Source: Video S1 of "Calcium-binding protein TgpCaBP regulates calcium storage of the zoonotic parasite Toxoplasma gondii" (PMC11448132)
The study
The authors characterise TgpCaBP, a protein with four EF-hand motifs, in T. gondii RH tachyzoites. They delete its gene with CRISPR-Cas9, put it back in a complemented line, and compare the lines in motility, invasion, egress, secretion and calcium assays.

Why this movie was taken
It belongs to a set of three time-lapse movies of gliding motility (knockout, wild type RH, complemented). The caption assigns this file to the knockout line treated with A23187, a calcium ionophore that raises cytosolic calcium. In the gliding assay, freshly harvested extracellular parasites in medium with 3 µM A23187 are placed on glass coverslips. Single panel, greyscale transmitted light; no fluorescent marker is mentioned for the movies. The methods say videos were shot for 10 min; no clock is printed, and the frame interval and the time of A23187 addition relative to the first frame are not given. Printed scale bar 5 µm.

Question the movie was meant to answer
How, if at all, do parasites lacking TgpCaBP move in the presence of A23187?

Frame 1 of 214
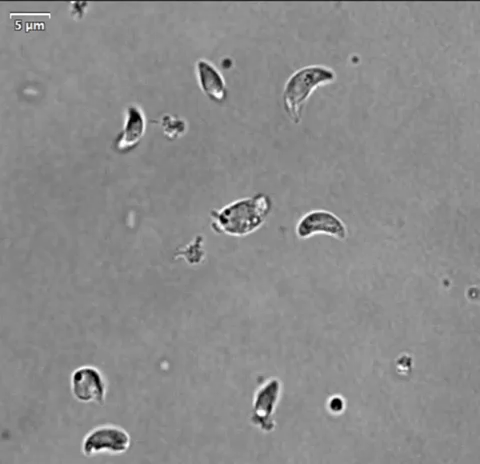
These are extracellular *Toxoplasma* tachyzoites, crescent-shaped cells about 5-7 µm long with no cilia or flagella, which move by gliding. From other work, a rise in cytosolic calcium activates kinases such as CDPK1. Micronemes then release adhesins at the apical end, the conoid extends, and myosin A under the plasma membrane pulls actin linked to those adhesins rearward, driving the cell forward. On glass this produces circular gliding, helical gliding or twirling upright on the posterior end (PMC3906025), and some cells also glide back and forth like a pendulum (PMC11631758). A23187 raises cytosolic calcium directly, so the movie asks whether parasites lacking the EF-hand protein TgpCaBP can still turn that calcium into movement. A defect persisting here could lie downstream of calcium release. It need not, because the same group reports that deleting this gene impairs calcium storage and efflux (PMC13689411), so the ionophore may raise calcium less than in wild type.

Several parasites lie on or near the coverslip and keep the curved, polarised shape set by the cortical microtubules and inner membrane complex. Some have one end brighter and blurred, probably tilted off the glass. One cell is broad and granular with projections at both ends, so it may be damaged or dividing; another is rounded with a short tail. Their fitness is therefore mixed. One frame cannot show who is gliding, and ionophore exposure so far is unknown.

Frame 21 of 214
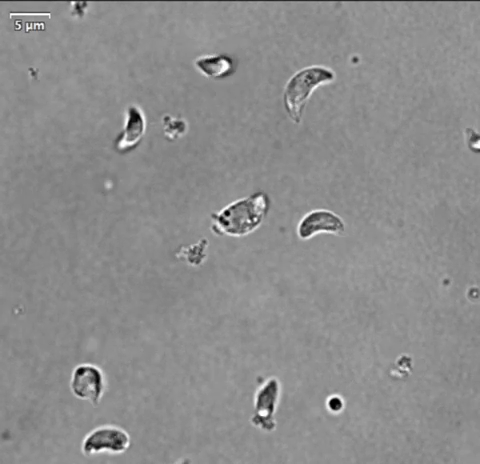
One parasite pivots while the population stays put: nobody in this interval travels a body length across the glass. The upper tachyzoite tips its rounded end off the coverslip, lies back down, then swings past horizontal around its narrow end, which barely shifts. That end is probably stuck to the glass, by secreted adhesins or nonspecifically. The narrower end is usually apical, whereas classical twirling stands on the posterior end, so this is not clearly twirling. Reversal and the lack of progress fit a tethered cell rocked by fluid or Brownian forces. Weak, unproductive motor activity or pendulum-like back-and-forth gliding, known from other work (PMC11631758), would also reverse.

The rounded, tailed cell turns only slightly, and the other crescents hold position, so they look attached but not gliding. Suspended particles shift and another parasite appears at the edge, so drift is possible. The first ten frames repeat a single image and later images are each held for two or three, so early stillness says nothing about motility and a fast spin could go unseen.

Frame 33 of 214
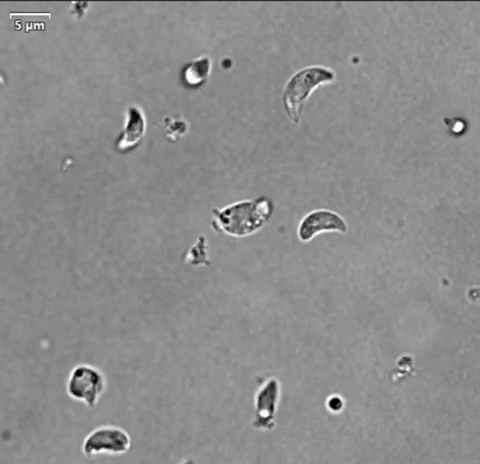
The upper tachyzoite keeps turning but still gains no ground. Its rounded end swings through roughly 130 degrees around the narrow end, passing through a nearly end-on posture as the body tilts off the glass, while the narrow end stays within a micron or two. This time the turn keeps one direction, which weakens simple back-and-forth rocking and leaves some motor-driven torque possible. A tether in moving fluid could do the same, and less than one full turn is not established twirling.

The newcomer at the edge shows what passive motion looks like here: it moves inward about 3 µm while tumbling between crescent and end-on views, not advancing along its long axis, so it is probably suspended. The granular cell turns slightly about one end, much as a nearby debris clump does. Most other crescents hold position. Despite the reported ionophore, no parasite has yet shown productive gliding, but the wild-type comparison and exposure time are missing.

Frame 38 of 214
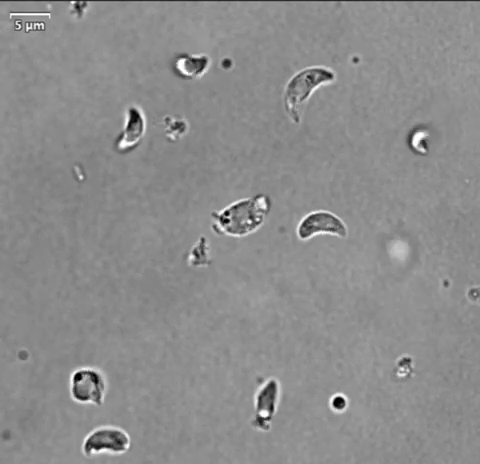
The upper tachyzoite keeps pivoting on its narrow end. Its rounded body rises until the cell stands nearly end-on, then drops only partway back, with that end still lifted and pointing roughly 30 degrees further round. The anchor point hardly moves, so whatever torque acts here, from the motor or from fluid pushing a tethered body, still does not become forward travel.

The newcomer covers about 5 µm, roughly a body length. For part of that path its out-of-focus rounded end leads, so helical gliding cannot be fully excluded. But it swings abruptly between end-on, elongated and crescent views, and loose particles nearby move 2-9 µm in differing directions, so passive tumbling above the glass remains likelier. Repeated images make its speed uncertain.

The tailed and granular cells turn only slightly, while the flat crescents stay put. Sustained attachment without gliding suggests that adhesion is not the missing step, although nonspecific sticking would look the same.

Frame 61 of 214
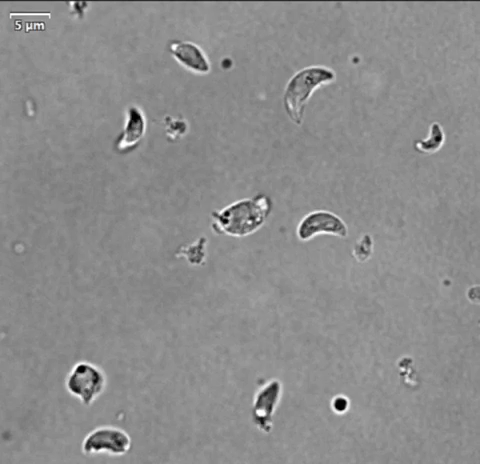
The upper tachyzoite now looks more like a tethered cell being rocked than one driving itself. Its rounded body swings up around the narrow end, drops back, then swings up again, while the anchored tip stays within about 2 µm. These reversals weaken the case for sustained torque in one direction. They do not exclude the motor, because tachyzoites are known from other work to glide back and forth in a pendulum-like mode (PMC11631758). The rounded, tailed cell also rocks back and forth.

The newcomer keeps tumbling but wanders only about 2-3 µm, with no run along its long axis, which weakens the helical-gliding alternative. Most of its body sharpens as it goes, so it is probably settling toward the glass. A blurred particle gives a passive comparison: it drifts about 6 µm toward a crescent, moves back a little and comes into focus as debris.

The flat crescents remain attached without travelling. Still no productive gliding appears, but loose contact with the glass, poor viability or incomplete ionophore action could explain this as well as loss of TgpCaBP.

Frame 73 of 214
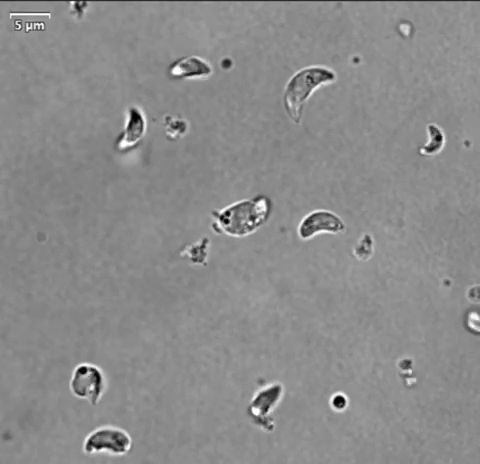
Several parasites now turn about nearly fixed points but still do not glide. The upper tachyzoite swings its rounded end down toward the glass plane, back up, then past horizontal, while its narrow tip stays within about 1 µm. The small crescent near the edge, probably the earlier newcomer, turns roughly 35 degrees one way, then back past its starting angle. Both its ends shift by 1-2 µm while its middle keeps its place. This supports settling and suggests it has now caught on the glass, though the contact is not at one visible tip.

The rounded, tailed cell rocks both ways as well. The upper and small cells at first turn in opposite senses, which argues against one current sweeping them all and favours independent Brownian rocking, though weak motor torque, pendulum-like gliding or local eddies could contribute. The cell touching debris turns modestly about that contact and keeps its new angle.

The other flat crescents stay put, while a granular body drifts in and out at the edge. Local attachment is thus not being converted into travel, as though adhesion and rearward actomyosin traction are not productively coupled. Nonspecific sticking or poor viability remain alternatives to loss of TgpCaBP.

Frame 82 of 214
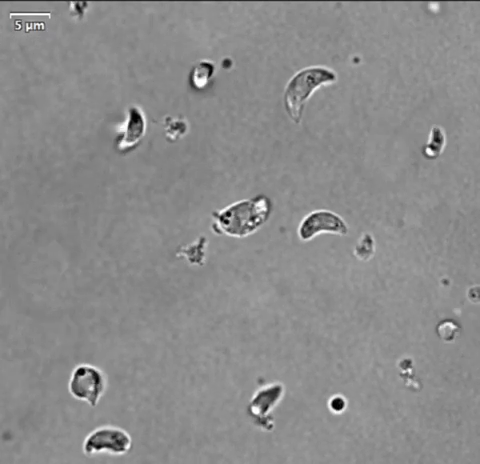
The parasites still rock on their attachments without travelling. The upper tachyzoite tips its rounded end up, lies flat again, then swings it well past horizontal while partly lifted, with its narrow tip staying within about a micron. The small crescent also foreshortens, pivots one way and comes back. This strengthens the case that it has caught on the glass, and neither cell keeps turning as a twirling parasite would.

Free material gives the passive comparison. The rounded granular body at the edge moves about 3 µm inward while a small particle drifts about 4 µm the opposite way, so uneven fluid motion or diffusion could supply the rocking. A blurred patch beside the left crescent shifts from its bright pole to its concave side while the cell holds still; it is probably loosely tethered or passing debris, not the parasite's own movement.

The other crescents remain fixed. Calcium-driven traction is still not evident, but these frames cannot separate a motor or adhesion defect from poor viability.

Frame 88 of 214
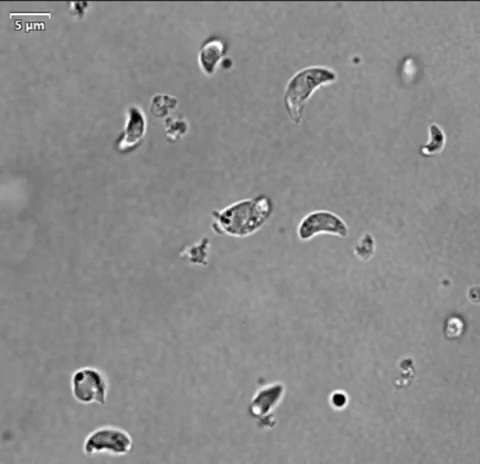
The upper tachyzoite turns over its attachment again without leaving it. Its rounded end lay below the narrow tip and now points almost the opposite way, while the tip stays within roughly a micron. Most of the swing happens in one step, and the next few images are near-duplicates, so its speed and the path taken cannot be read. A half-turn fits a loose tether better than gliding, though a brief motor kick is possible.

The small crescent flattens and shifts slightly about its held end, and the tailed cell turns perhaps 20 degrees. The other crescents stay fixed.

The blurred patch beside the left crescent crosses to its convex side; a granular fragment then appears just beyond, apparently the same object coming into focus. This favours passing debris over a lasting tether or anything shed by the parasite. The granular body at the edge wanders about 2 µm and returns, so fluid and Brownian motion remain sufficient. Ionophore-driven travel is still absent.

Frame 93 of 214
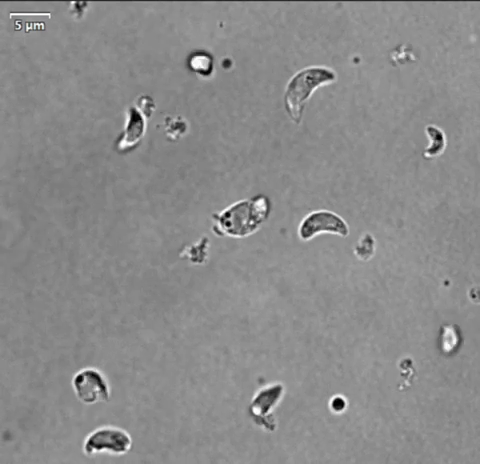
The upper tachyzoite rears up on its attachment rather than travelling. Its rounded end lifts out of focus and the body then stands almost end-on, with the base still within 1-1.5 µm of its old position beside a bead that stays fixed on the glass. Upright posture alone is not twirling, which would need sustained spinning about the long axis. The rounded, tailed cell turns perhaps 20-30 degrees and then swings back, so here too a tethered body being rocked explains more than steady motor torque.

The debris beside the left crescent drifts back about 2 µm and touches its pole while the parasite holds still. My dismissal of a lasting tether was therefore too firm; chance return and a loose link are both possible. From other work, active tachyzoites can carry bound beads rearward along their surface, so this contact could reveal cortical motor activity, but no such transport is visible yet.

The other flat crescents remain attached without gliding.

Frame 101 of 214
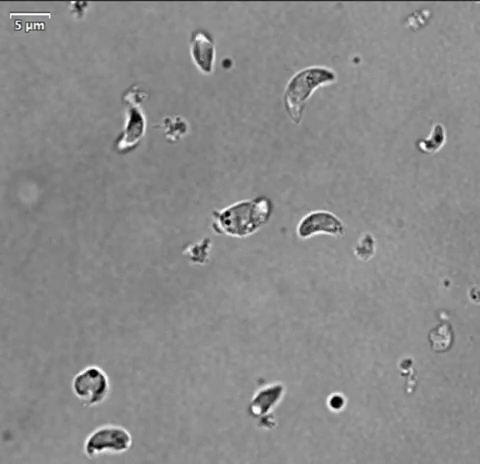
The upper tachyzoite comes back down from its upright posture with no visible spin that would suggest twirling, although the unknown interval between images could hide a fast one. Its narrow tip appears first, then the body lies almost flat over the following images, with the rounded end still partly lifted. The tip stays within about 1 µm, beside the same fixed bead. This looks like a rigid cell falling about a polar tether rather than being pulled along.

The rounded, tailed cell turns roughly 60 degrees, mostly in one step, then holds. The small crescent pivots and lifts one pole, and the central crescent shortens slightly at one end, probably by tilting. None advances. Free debris drifts about 5 µm meanwhile, so fluid or Brownian forces could account for these movements.

The debris at the left crescent's pole moves about 2 µm off, then returns. That second return strengthens the case for a loose link, but it is not carried rearward along the cell, so there is still no evidence of cortical motor transport.

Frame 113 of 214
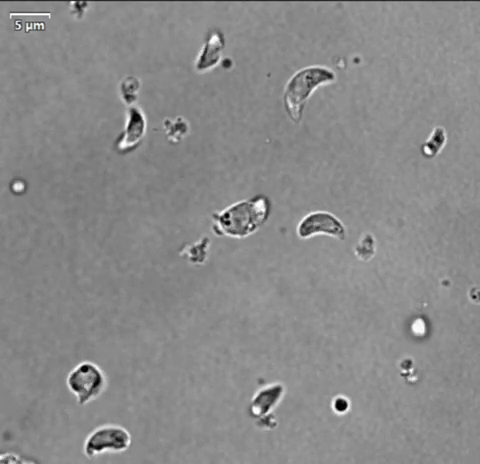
The parasites keep fluctuating about fixed attachments, and none turns the reported calcium stimulus into travel. The upper tachyzoite wobbles and foreshortens, then its rounded end swings roughly 40 degrees over to the other side while its narrow tip strays only about 1 µm. The rounded, tailed cell turns its tail about 45 degrees one way, then swings it back past its starting direction. The small crescent changes from a curved to a straight profile without leaving its place, so it has probably rolled or tilted on its contact.

Free particles show that the medium alone could supply such motion: the granular body wanders about 3 µm and leaves focus, and another particle bobs through the focal plane. The central crescent regains its tapered end, supporting tilting rather than a change in cell shape.

The debris stops wandering and sticks beside the left crescent's pole, moving no more than about 0.2 µm after it settles. It is now held firmly rather than loosely, but whether by the parasite, the glass or both cannot be told because the cell does not move either. Its failure to travel rearward therefore says little about the cortical motor.

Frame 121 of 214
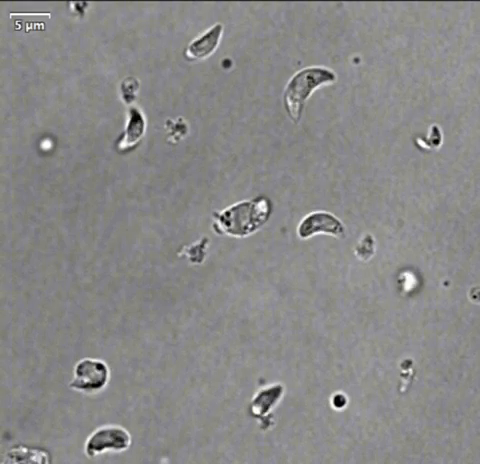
The parasites still follow the medium rather than driving themselves, though the upper tachyzoite makes its clearest shift of position so far. After only slight wobbling it jumps in one step to lie flat, its centre about 1.5 µm further from the fixed bead and its pointed tip away from it. Which end held the cell cannot be followed across that step, so the tether may be slack or may have slipped. The two nearest-to-hand passive references, suspended particles, drift about 6 µm with a shared component in the same direction, so flow is a likelier cause than a short glide, although a brief motor pull is possible.

The rounded, tailed cell turns roughly 50 degrees, its tail and a dark internal granule moving round together, so it rotates as a rigid body. The small crescent tilts into a sharply bent profile near its contact.

The other crescents stay attached, and the left one keeps its debris at the same pole. Sustained calcium-driven traction remains absent.

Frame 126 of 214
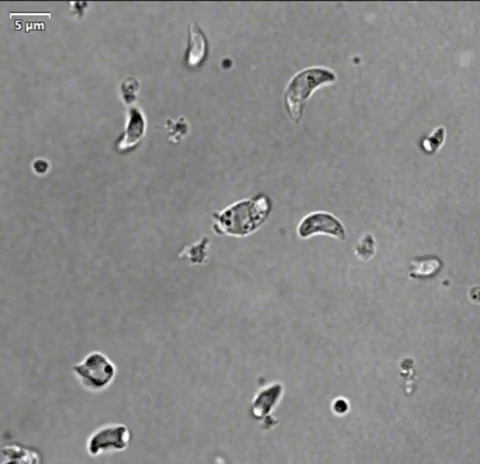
The upper tachyzoite loses or shifts its earlier contact without gaining any directed travel. Its pointed tip, which used to stay put, now sweeps about 3.5 µm, turning the body about 50 degrees, while the rounded end stays within roughly 1.5 µm. That rounded end is itself bright and blurred, so it probably stands off the glass and need not be the new point of contact. The whole body then brightens as it lifts further. Twirling would use the posterior end, presumably the rounded one, but this partial turn shows no sustained spin.

The rounded, tailed cell turns about 35 degrees further in the same sense as before, its tail and granule still moving rigidly together. A continued one-way turn is not simple rocking, yet it is small enough for fluid or Brownian torque. The crescent below it, steady until now, lifts one pole out of focus, so its attachment is only partial; the small crescent straightens as it tilts.

Two suspended bodies drift nearly 3 µm in roughly opposite directions, so diffusion or local flow could suffice. Loose, shifting contacts weaken the idea of firm adhesion with only traction missing, though neither cause can be tied to TgpCaBP here.

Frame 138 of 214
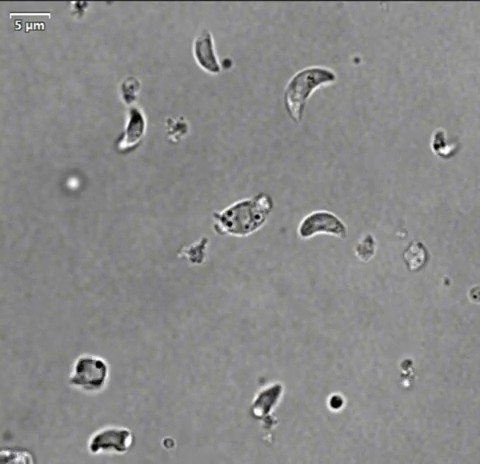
The upper tachyzoite rolls about its long axis, the closest it has come to a gliding-like movement. Its convex side switches to the opposite flank: the tilted body lies flat, passes through a straight, spindle-like profile, then shows a crescent curved the other way. From other work, helical gliding couples such a half-roll to an arc of forward travel (PMC3906025). This cell instead shifts only about 1.5 µm, bringing its end beside the fixed bead. If the end orientation is followed correctly, the rounded, presumably posterior end leads, opposite to apical-first gliding. That end also moves by 2-3 µm, so it is not anchored.

A suspended particle moves about 4 µm one way, then wanders without matching the cell, so common flow explains the shift poorly. Brownian rolling on a loose contact is likelier, though a weak motor stroke remains possible. The tailed cell turns roughly 30-40 degrees and the small crescent folds into a bent profile, probably by tilting. The other parasites essentially stay put, so sustained calcium-driven travel is still absent.

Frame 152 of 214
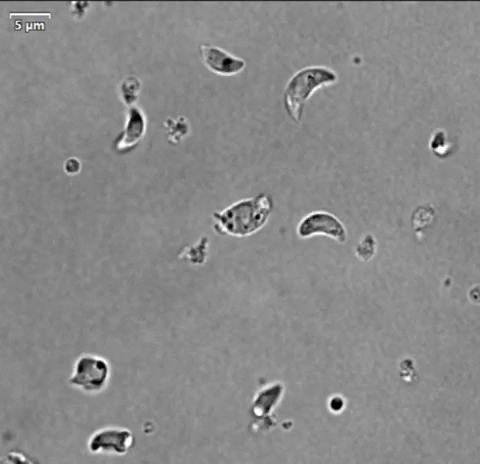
The upper tachyzoite stays near the fixed bead, and its first step past the bead is still well short of gliding. One end lifts out of focus while the other repeatedly meets the bead, and the body swings across this contact. In the last step it settles flat over the bead, with the leading tip about 2 µm beyond it. Part of that reach comes from flattening, but the trailing end follows by roughly 1 µm, so the cell probably slipped along its axis. The suspended granular body drifts about 5 µm in a different direction, so uniform flow explains the slip poorly. A weak motor stroke is possible, but so is Brownian sliding on a loose contact.

The bead itself seems to remain in place, so it gives no sign of surface transport.

The tailed cell is now nearly still and the small crescent only tilts. The left crescent holds its debris at the same pole, and the other attached parasites show no sustained calcium-driven travel.

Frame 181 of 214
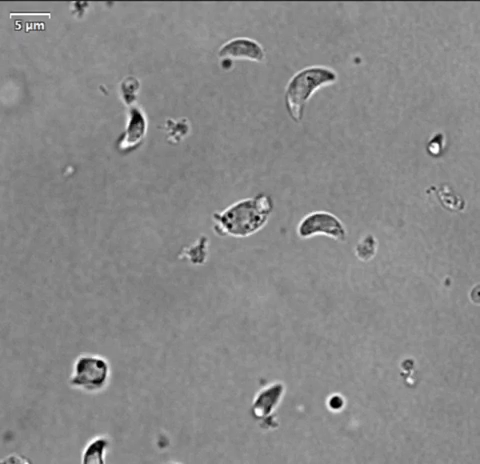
The upper tachyzoite does not follow up its slip past the bead. It retreats, tilts up on the opposite side, crosses the bead again, and ends on the far side as a crescent curved the other way. Its centre ends about 2.5 µm from where it began, but the path doubles back and the body repeatedly rolls and foreshortens. This weakens the case I left open for a weak motor stroke and favours Brownian wandering on a loose contact. The bead stays put, so nothing indicates surface transport.

The crescent below the tailed cell now loosens further: it tilts, turns by probably more than 60 degrees and partly leaves the field, without a clear run along its axis. Its contact point cannot be followed, so active movement is not excluded.

A suspended sphere drifts nearly 6 µm and then doubles back, so the medium alone can move bodies this far. The small crescent tips almost end-on, while the left crescent, the tailed cell and most others hold position. Sustained gliding remains absent despite the reported ionophore, whatever the cause.

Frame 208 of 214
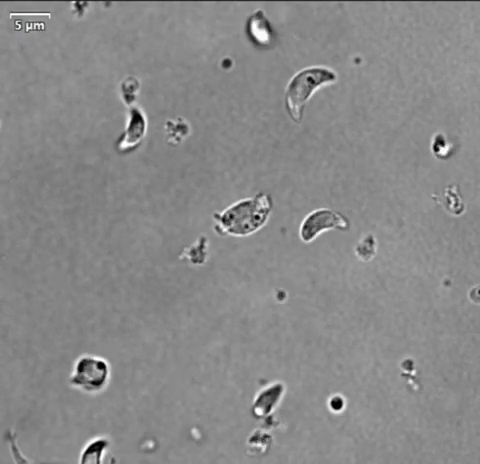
The upper tachyzoite drifts clear of the bead instead of gliding away. It repeatedly rolls and tilts across the bead, with one end usually touching or near it, its long axis swinging one way and then the other. Over the last few images it shifts about 3 µm, ending bright, blurred and foreshortened, so most of the body has probably lifted off the glass. One darker tip may still reach the focal plane, so complete release is not established. Over the last step a suspended body moves about 1 µm in roughly the same direction as the cell, favouring passive drift, although a brief motor push cannot be excluded. The bead stays behind, as expected if it was fixed to the glass and never bound to the parasite.

The central crescent, long steady, now turns roughly 15 degrees, and its tapered end becomes paler and more exposed while its centre barely moves. That looks like rocking on a loosening contact; conoid extension cannot be resolved here. The crescent below the tailed cell holds still after its earlier turn, and the small crescent only tilts. Contacts fail without sustained traction, but that still cannot be attributed to loss of TgpCaBP.

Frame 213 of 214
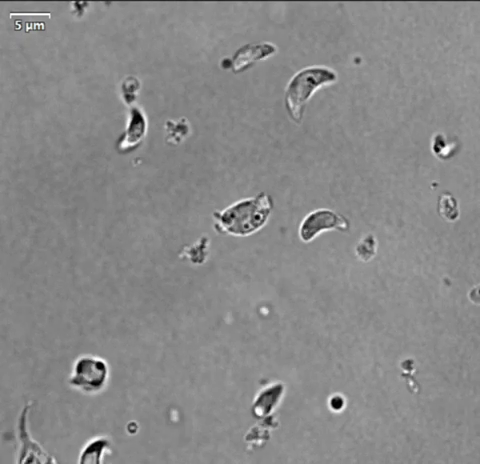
The upper tachyzoite falls back to the bead rather than escaping. It flattens from a blurred, tilted posture into an upright spindle, then turns about 70-80 degrees to lie with its blunter end against the fixed bead. A slack link to the glass or bead may have persisted, although chance return is possible. Its centre shifts about 3.5 µm in two steps, partly through untilting, and the blunter, presumably posterior end comes to the bead, so this is not convincing apical-first gliding. A tapered granular body, probably cell debris, drifts about 4 µm roughly the other way, so a single uniform current is unlikely; Brownian tumbling remains sufficient.

The central and left crescents hold still. By this point no parasite has shown a sustained glide or twirl despite the reported ionophore. A block downstream of calcium entry would fit. So would a smaller calcium rise or fewer adhesins, since this knockout is reported to store calcium poorly, secrete micronemes poorly and make little of the adhesin MIC3 (PMC13689411). Untreated, wild-type and complemented controls, plus viability checks, are needed to implicate TgpCaBP.

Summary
Tachyzoites glide when a cytosolic calcium rise triggers microneme secretion and actomyosin pulls the released adhesins rearward. From other work, this gives circular or helical travel, upright twirling (PMC3906025), or back-and-forth pendulum gliding (PMC11631758). Here parasites reported to lack TgpCaBP and to be in A23187 mostly stay attached. No clock is printed, so times are frame numbers; the 214 frames hold only about 83 different images.

The upper tachyzoite pivots on its narrow end from early in the movie to about frame 113, loses or shifts that contact around frames 121-126, and rolls near frame 138. It then wanders back and forth across a fixed particle until frame 213, ending about 5 µm from its starting position by a reversing path. A newcomer tumbles in, catches on the glass by about frame 73, then tilts in place. The tailed cell rocks and turns until about frame 138, then stops. The lowest crescent lifts one pole by frame 126, then loosens and turns (frames 152-181), and the central one turns about 15 degrees by frame 208. Most others hold still. A freely suspended sphere shifts about 2.6 µm between images and the upper tachyzoite only about 1.1 µm (root mean square), so passive forces could explain its movements.

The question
In this movie the parasites do not show sustained gliding or twirling despite the reported ionophore; they rock, tilt, roll and slip. The still cells in frames 1, 61, 101, 138 and 213, and the pivoting in frames 21-113, show this. The roll at 126-138 and the slip at 138-152 come closest to gliding, but they are short and the slip is reversed by frame 181. Pendulum gliding and spins too fast for the images cannot be excluded.

In the companion wild-type movie, two of three parasites travel 26 and 31 µm over a similar number of images, in different directions, while the third stays nearly in place. In the complemented movie several parasites cross the field while others stay fixed. The upper knockout cell takes steps almost as large as wild type, but its steps do not add up in one direction. This agrees with the authors' caption of decreased sensitivity to A23187.

The answer is still partial. There are about nine knockout cells of mixed condition in one field, image intervals and exposure time are unknown, and no untreated movie is supplied. Neither can the movie show whether calcium rise, secretion, adhesion or motor fails. Other work reports that this knockout stores calcium poorly, secretes micronemes poorly and makes little MIC3 (PMC13689411), so several steps may be weak at once.

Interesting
1. Debris wanders to one pole of the left crescent and from about frame 103 to 213 stays there, moving no more than about 0.2 µm. It may be stuck to the parasite, the glass or both, so its failure to move rearward does not show that cortical transport is idle. Confidence is high for retention, low for cause. Test with adhesin-binding beads, with and without cytochalasin D.

2. The tailed cell and small crescent move early but hold nearly the same poses at frames 138 and 213, while the lowest crescent loosens. Contacts may strengthen in some cells and fail in others, through secretion differences or nonspecific sticking. Confidence is moderate. Test with MIC2 surface staining, flow detachment and viability dye.

3. In the broad granular cell, dark granules stay clustered at one end while bright granules near the other end fade and dark ones appear close by between frames 113 and 131. No granule is seen to cross the cell, so this is probably granules changing focus as the cell slowly tilts or settles, as suspended spheres here also flip between bright and dark. Real organelle movement is less likely; confidence is moderate. Test with z-stacks, organelle markers and propidium iodide.

